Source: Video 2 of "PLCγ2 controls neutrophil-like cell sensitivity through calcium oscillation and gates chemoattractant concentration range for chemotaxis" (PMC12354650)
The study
The authors compare control HL60 cells (CTL) with cells in which PLCγ2, an enzyme that makes the calcium-releasing messenger IP3, is stably knocked down (plcg2kd). They film calcium and other signals after adding the chemoattractant fMLP at several doses.

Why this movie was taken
It is one of three calcium movies, at 10, 1 and 0.1 nM fMLP; by its number this is 1 nM (the frames do not print the dose). Cells on fibronectin-coated glass carry Fluo-4 (green, brighter when cytosolic calcium rises). Alexa 633 (red) is mixed with the fMLP, so red in the medium shows that the stimulus has arrived. Top row CTL, bottom row plcg2kd. Bottom columns: green, red, transmitted light, merge. In the top row, green is second and the first column is probably red. Confocal; 31 frames, with the bottom clock running 0 to 60 s (about 2 s apart). The top clock is in minutes, and the top row is blank by the last frame. Scale bars 20 µm.

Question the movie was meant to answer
How does Fluo-4 signal behave over time in individual CTL and plcg2kd cells given 1 nM fMLP, and do the two differ?

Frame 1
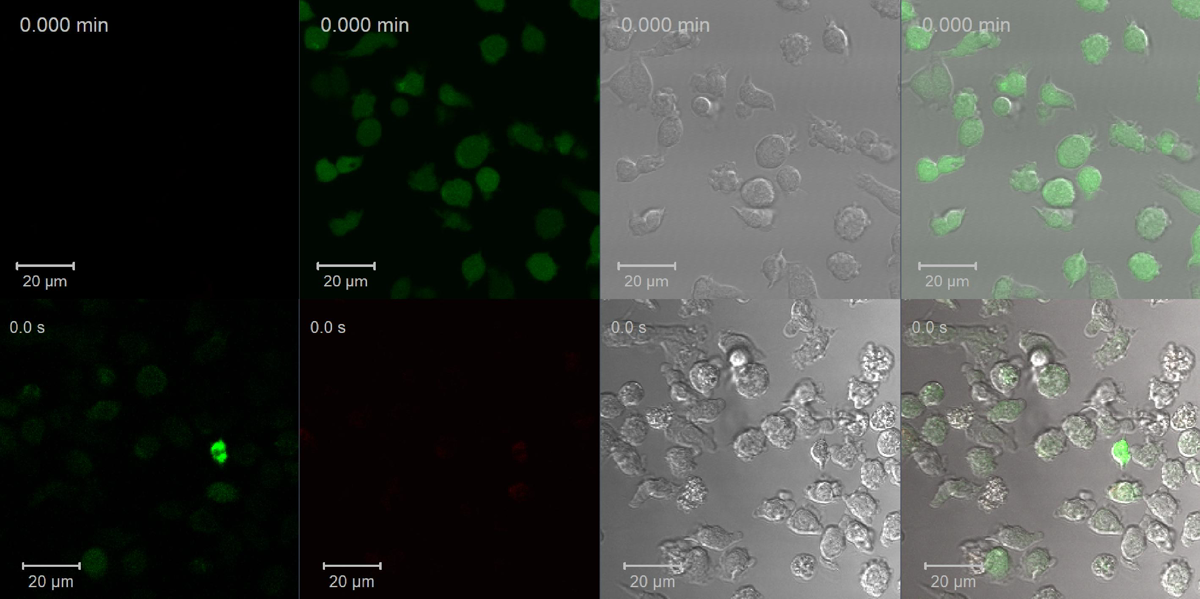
These neutrophil-like HL60 cells sense fMLP, a bacterial-type peptide, through formyl peptide receptors coupled to Gi. In neutrophils, the released Gβγ activates PLCβ, which cleaves PIP2 into IP3 and diacylglycerol; IP3 opens ER calcium channels, and store-operated entry then helps sustain the rise until pumps clear it. PLCγ2 makes the same IP3 but is classically driven by tyrosine kinases and recruited with help from PIP3, so knocking it down asks whether this chemoattractant response also needs it. A low dose such as 1 nM should occupy only part of the receptor pool, where a lost IP3 source might matter more. The plcg2kd recording used here is also the bottom row of the paper's 10 nM movie, so its dose is uncertain and the two rows may not be a matched pair.

Both populations are still unstimulated, since no Alexa 633 fills the medium; the faint red on a few plcg2kd cells is probably background. CTL cells hold a fairly even, moderate Fluo-4 signal, while most plcg2kd cells are dimmer. Fluo-4 is not ratiometric, and the two rows differ in frame interval and background, so dye loading or acquisition settings could explain that gap, and each cell is best judged against its own baseline. One small plcg2kd cell is already intensely bright, perhaps damaged, overloaded with dye or spontaneously active. Many cells in both rows are already spread, elongated or ruffled, so adhesion to fibronectin has engaged their cytoskeleton before any added fMLP.

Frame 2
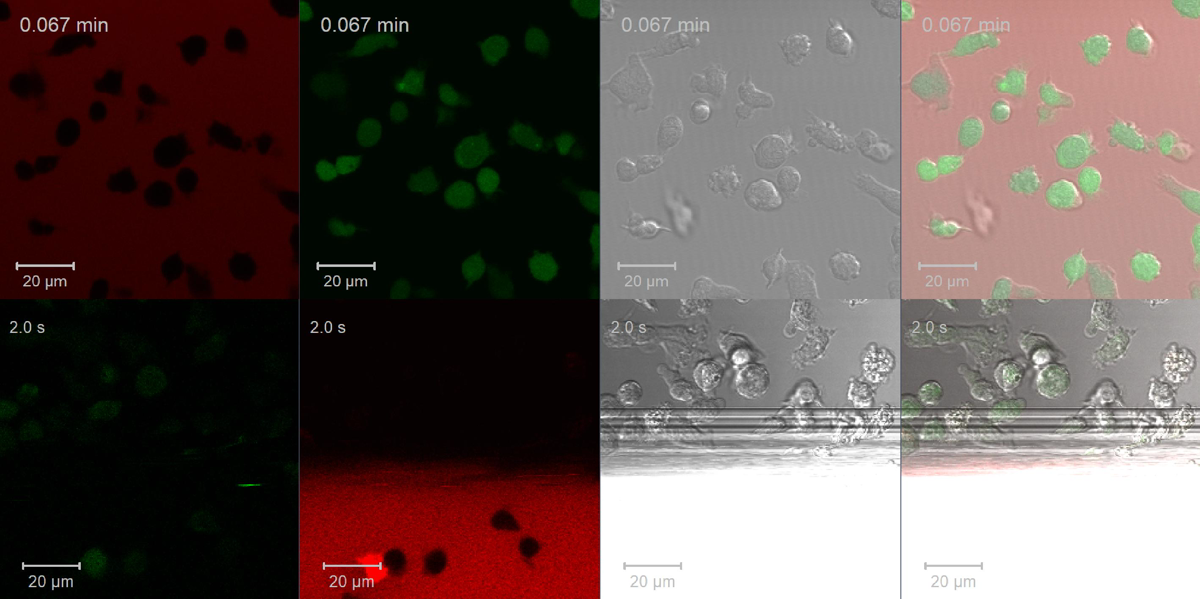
The fMLP has now reached the CTL cells. Alexa 633 fills their medium, and most cells stand out as dark silhouettes, so their membranes are intact and the stimulus is acting on surface receptors. Their Fluo-4 is essentially unchanged, with no spike. That fits a lag while receptors activate Gi and IP3 builds up enough to open ER channels, a delay that in other cells tends to lengthen at low dose.

The plcg2kd cells were caught during the addition itself. Because the scan runs downward, only the lower part of their field records Alexa-filled medium. Just four cells clearly exclude the dye there, where roughly fifteen lay 2 s earlier, so the flow has swept most of them off the glass and only the firmly attached remain. One bright object may be a leaky cell or a dye clump. The four excluding cells keep their starting Fluo-4, which is too early to call a defect and shows that the dye itself adds nothing to the Fluo-4 signal. The intensely bright cell has been replaced by a streak, probably because flow moved it during the scan, so this is not calcium recovery. The clocks differ (4 s against 2 s), so the responses should be aligned to dye arrival.

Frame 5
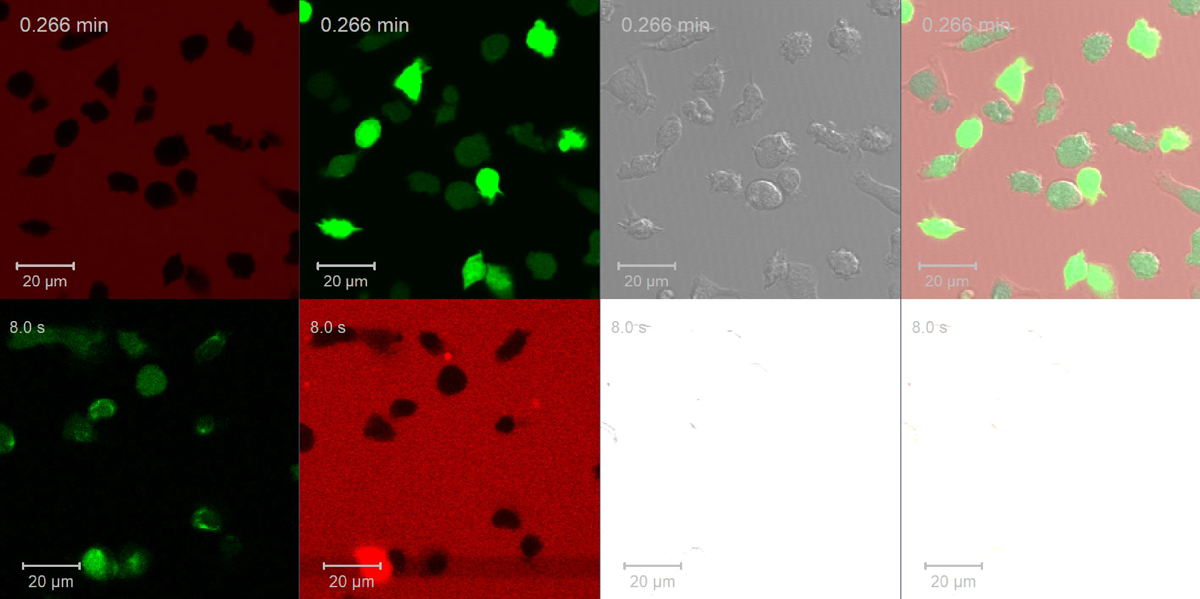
CTL cells are now firing calcium one by one. Three had flared within about 4 s of the first dye-filled frame, several more followed over the next 4 s, and one beside an earlier responder joined last. About nine are now bright, at least four to seven times their own baselines, and most have barely begun to fall. Their neighbours, bathed in the same Alexa 633, stay near baseline. This looks nearly all-or-none, as expected if 1 nM fMLP brings each cell to an IP3 threshold at a different time. Calcium itself sensitises IP3 receptors, so ER release can then become regenerative. Receptor number and store filling probably set who fires and when.

The plcg2kd cells also fire, and almost in step. Between 2 and 4 s nearly every remaining cell brightens, and by 8 s eleven of about twelve are roughly four to ten times above their own dim baselines, a comparable fold-rise to CTL, although a near-black baseline makes the exact ratio soft. The cells already outlined by dye at 2 s rise about 2.5- to 6-fold in one frame while their silhouettes barely change, so neither dye nor a focus shift explains it. The round cell fills evenly and still climbs, so its rise is a whole-cell one. Some IP3 source, probably PLCβ or residual PLCγ2, is therefore enough to release calcium quickly in these cells, though flow during the addition could contribute.

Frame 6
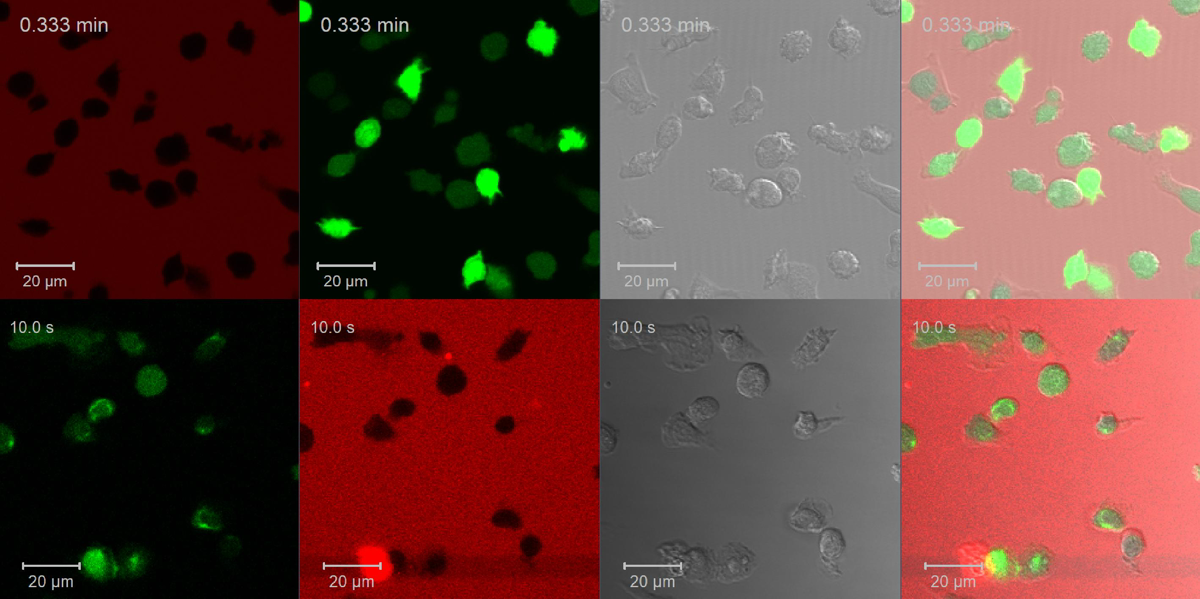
Calcium clearance has started in the first CTL responders. Several flared cells have lost some of their uniform Fluo-4 glare, one oval cell falling by about a quarter in 4 s and showing internal texture, and the dimmer partner of the touching pair has faded too. Pumps returning calcium to the ER and out across the plasma membrane are probably beginning to outpace release. The last cell to join is still brightening, and others remain intensely bright, which could reflect continuing release or entry, or a saturated signal hiding an early decline. I see no clear new responder, and the quiet neighbours stay quiet.

The plcg2kd cells are near the top of their calcium response. The round cell reaches its peak, about five times its starting level, while most others hold or slip by up to about a tenth, some with brighter off-centre patches. Transmitted light is readable again and shows about a dozen attached, spread or ruffled cells where a crowded field lay at 0 s, so only firmly adherent cells can be followed. Their near-simultaneous rise, within 2 to 4 s of dye arrival, contrasts with the scattered CTL firing, which is not what a simple loss of IP3 supply predicts.

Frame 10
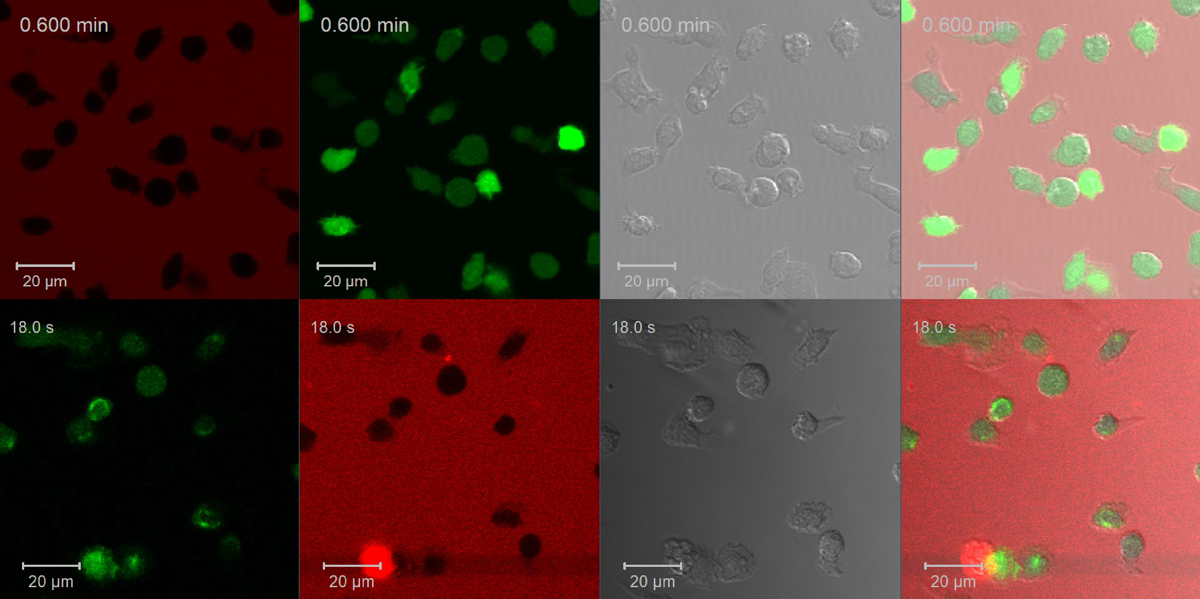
CTL cells are now clearing calcium, so the flares are transient, each ending on its own schedule. Over these 16 s, one early responder falls almost to its neighbours' level, several lose their glare and regain internal texture, and one stays intensely bright while it pulls in its irregular outline and rounds up. Bleaching would not explain the falls, because quiet neighbours under the same illumination do not fade alongside them. Calcium pumps are probably outpacing release as IP3 falls or IP3 receptors inactivate, while store-operated entry could prolong the brightest response. One cell that was only moderately bright rises further between 32 and 36 s, roughly 30 s after dye arrival, so firing times are widely spread at this dose.

Most plcg2kd cells are clearing calcium too, from a response that began together. The round cell drops by about 40% from its peak while its dark Alexa silhouette stays unchanged, so this is calcium falling rather than the cell leaving the optical section. The spread upper cells and the tailed cell decline similarly, but the upper cell of the central pair and one at the field's edge stay about four times above baseline. Their release or entry probably outlasts that of their neighbours. The cells remain attached in dye-filled medium.

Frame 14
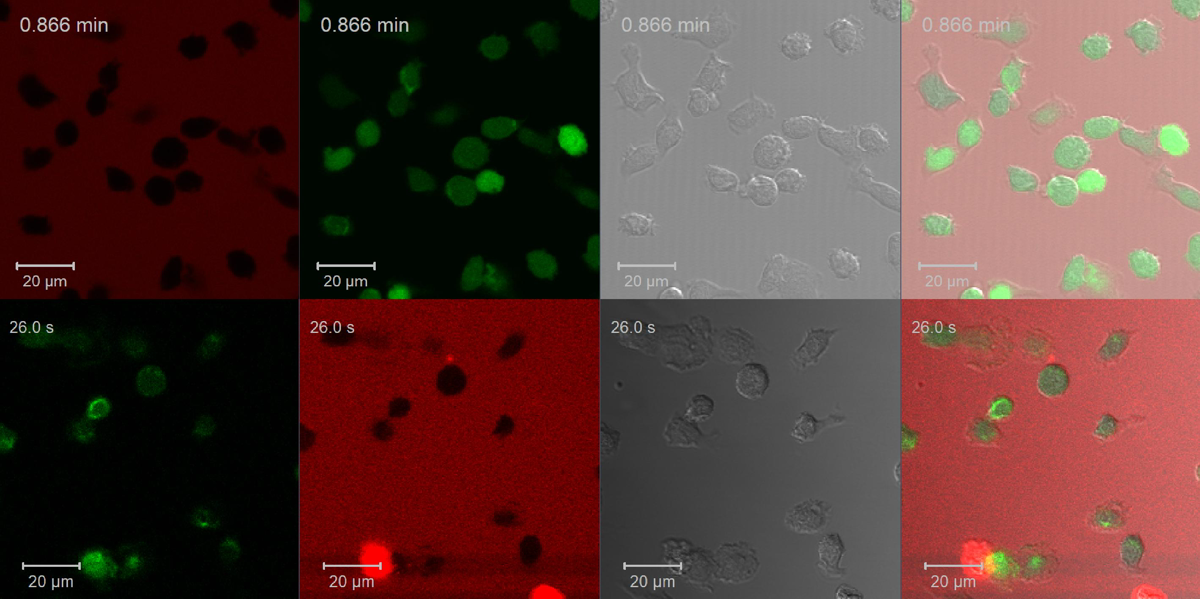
Most CTL responders are finishing their calcium transients. The lower-left responder returns nearly to its neighbours' level, others fade, and even the most persistent cell loses its saturated look and shows internal texture. Its long plateau probably reflects more IP3 or store-operated entry, now overtaken by pumps. A bright cell at the lower edge could be a late responder or one drifting into view.

Not every dimming here is calcium clearance. One small CTL cell fades in Fluo-4 as its Alexa silhouette also fades, while transmitted light shows a broad, ruffled outline. It has probably flattened below the optical section. Another CTL cell travels about 30 µm in 16 s, too fast for crawling, so it is likely loosely attached and carried by flow.

The plcg2kd round cell has now lost about three-quarters of its calcium rise, with its silhouette still sharp, so clearance works without normal PLCγ2 levels. The upper pair cell and the edge cell stay high, so cells differ in how long calcium is sustained. The rimmed and lower spread cells dim as well, but their silhouettes shrink at the same time, so flattening or focus drift could account for part of that. An upper cell similarly loses its silhouette while remaining broadly ruffled.

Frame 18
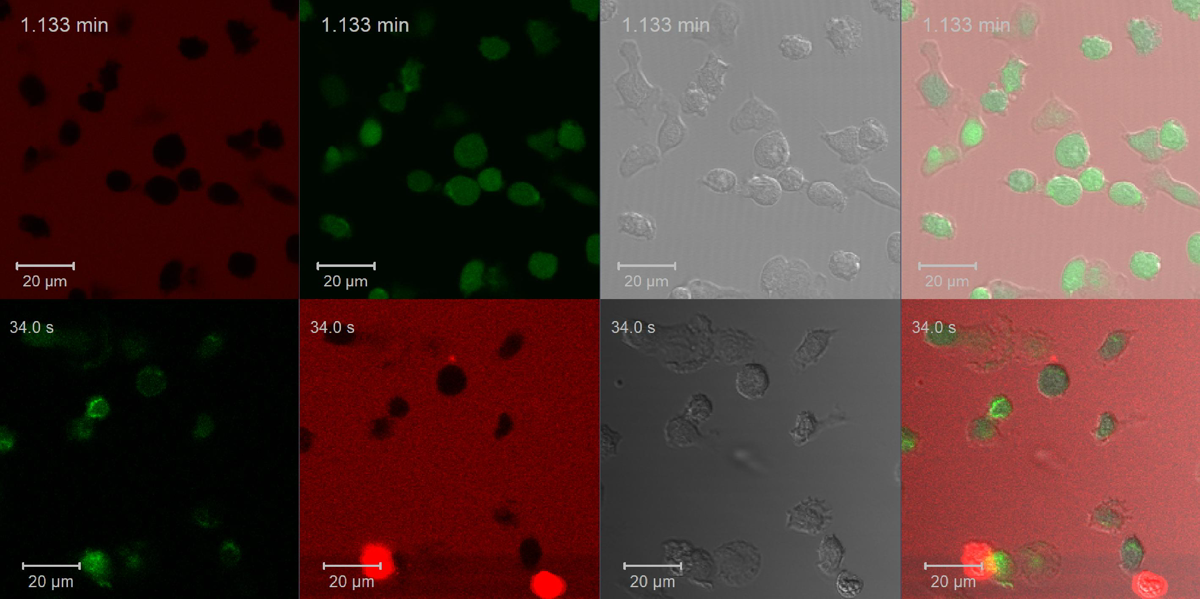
A CTL cell fires calcium a second time, about 50 s after fMLP arrival. The oval cell, which flared at 0.200 min and settled near its neighbours' level by 0.600 min, flares again within a single 4 s interval, stays fairly high for another 4 s, then falls most of the way by 1.133 min. Its two spikes are about 44 s apart, so its stores had refilled enough and its receptors were still signalling. The sharp repeat rise probably reflects regenerative IP3-receptor release, as in calcium oscillations, with fast clearance suggesting little sustained entry. Meanwhile the most persistent responder drops close to its neighbours. Another oval CTL cell drifts over 20 µm without flaring, so displacement alone does not trigger calcium release.

The plcg2kd cells show no second transient about 32 s after dye arrival. The round cell is close to its starting Fluo-4 level, completing one rise and fall, while the upper pair cell and the edge cell remain about four times above baseline. A lower cell loses Fluo-4 and its dark silhouette while remaining broad and ruffled, consistent with flattening or a higher optical section. Its neighbour brightens slowly as its silhouette widens, so that change cannot be read as calcium. The Alexa-bright object at the lower edge has a cell outline but little Fluo-4, favouring a leaky cell over a dye clump there.

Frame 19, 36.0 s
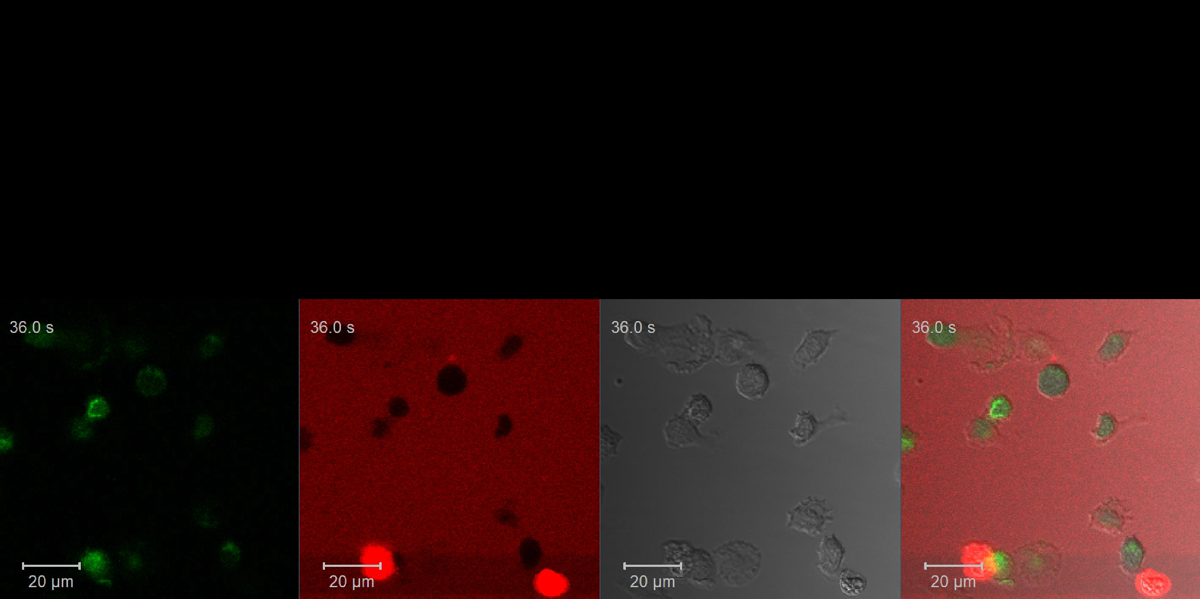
The plcg2kd cells have mostly come down from their calcium response about 34 s after fMLP arrived. The round cell holds a low Fluo-4 signal only slightly above where it started, while the upper cell of the central pair and the one at the field's edge remain about four times above baseline. No cell starts a new transient in this 2 s step. The intact cells still exclude Alexa 633 and look attached and ruffled, so loss of the stimulus or of the cells does not explain the quiet. IP3 has probably fallen below the level needed for further regenerative release in most of them, while prolonged entry could keep the two bright cells high.

The CTL record has ended; the blank row is missing data, not a loss of calcium. CTL cells were followed for about 64 s after their first dye-filled frame, and one fired its second flare roughly 50 s in. The plcg2kd cells will reach that age before their clock ends, so the remaining frames can show whether any of them repeats.

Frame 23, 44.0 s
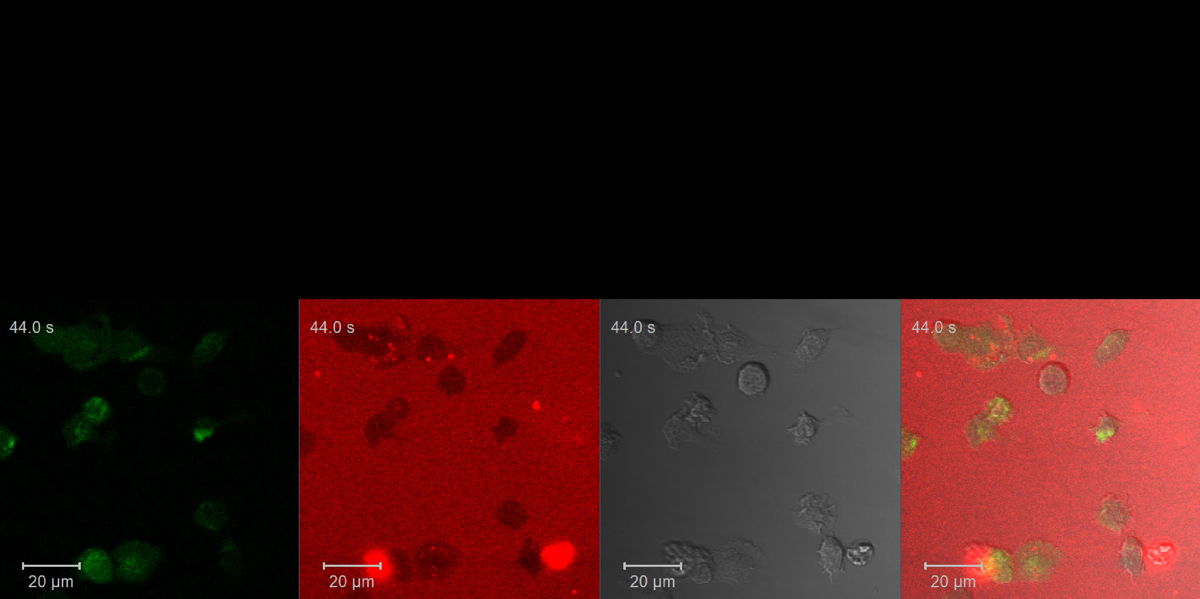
The plcg2kd cells show no clear second calcium transient about 42 s after fMLP arrived. Most of their Fluo-4 change here is better explained by the optical section moving down toward the glass. Broad adherent footprints emerge together in Fluo-4 and as Alexa-excluding areas, while the round cell, which probably has little contact with the glass, dims in Fluo-4 and loses its strong silhouette. A common shift in focus explains these opposite changes better than separate calcium rises and falls. The small tailed cell is the main uncertainty: it gains a bright patch along one edge and nearly triples in Fluo-4. The spread upper cell gains about as much, which favours basal cytoplasm coming into view, but a local calcium release is not excluded.

The returning footprints confirm that these cells are flat and adherent, and show that vanishing silhouettes need not mean active spreading, since focus drift can hide them. Alexa-bright spots appearing with this plane are probably dye aggregates on the glass or cell surface, though uptake into vesicles remains possible.

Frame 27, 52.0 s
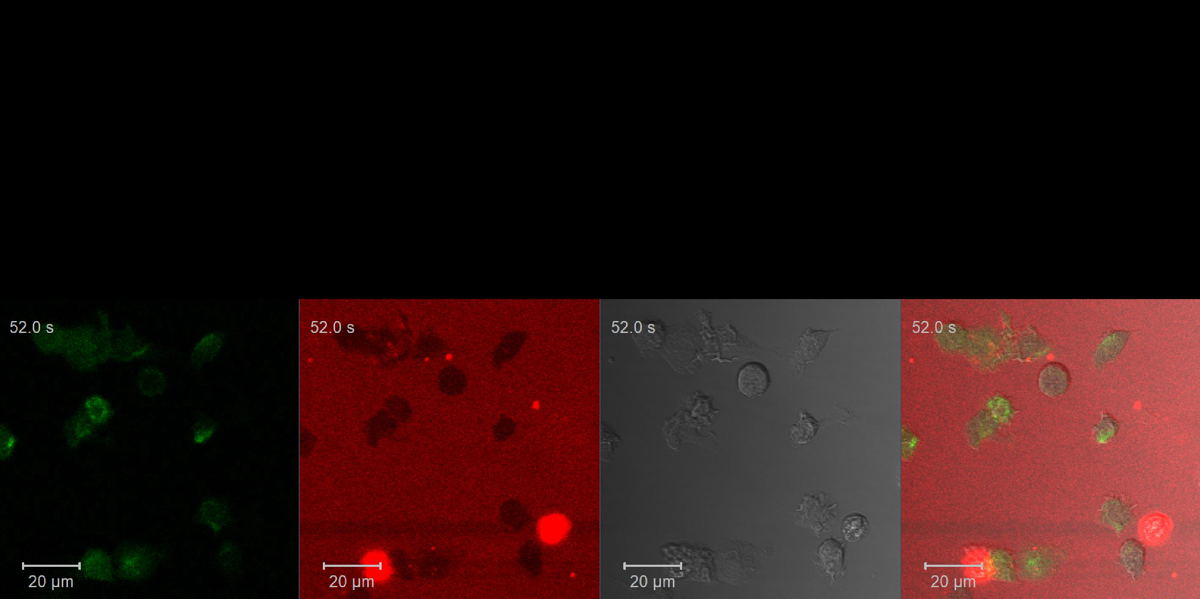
The plcg2kd cells have now had fMLP for about 50 s, the age at which one CTL cell fired a second time, and none repeats its first calcium transient. With so few cells, and only one clear CTL repeat, that says little about PLCγ2. The round cell sits at its resting level, while the upper pair cell and the edge cell keep Fluo-4 well above theirs, which could be sustained calcium entry or simply the lower section through them. The small tailed cell's edge patch fades gradually without spreading. If it was local calcium release, it did not recruit the rest of the cell. However, the round cell's silhouette sharpens as a lower footprint and some Alexa-bright spots fade, so the optical section has probably risen partway and could explain the fading.

The mobile Alexa-bright object is a rounded, granular cell filled with dye and showing little Fluo-4, which strengthens the leaky-cell reading. It shifts about 9 µm in 8 s, too fast for ordinary neutrophil crawling, so this probably dead cell is drifting passively. Its intact neighbours stay anchored and spiky-edged, still excluding dye.

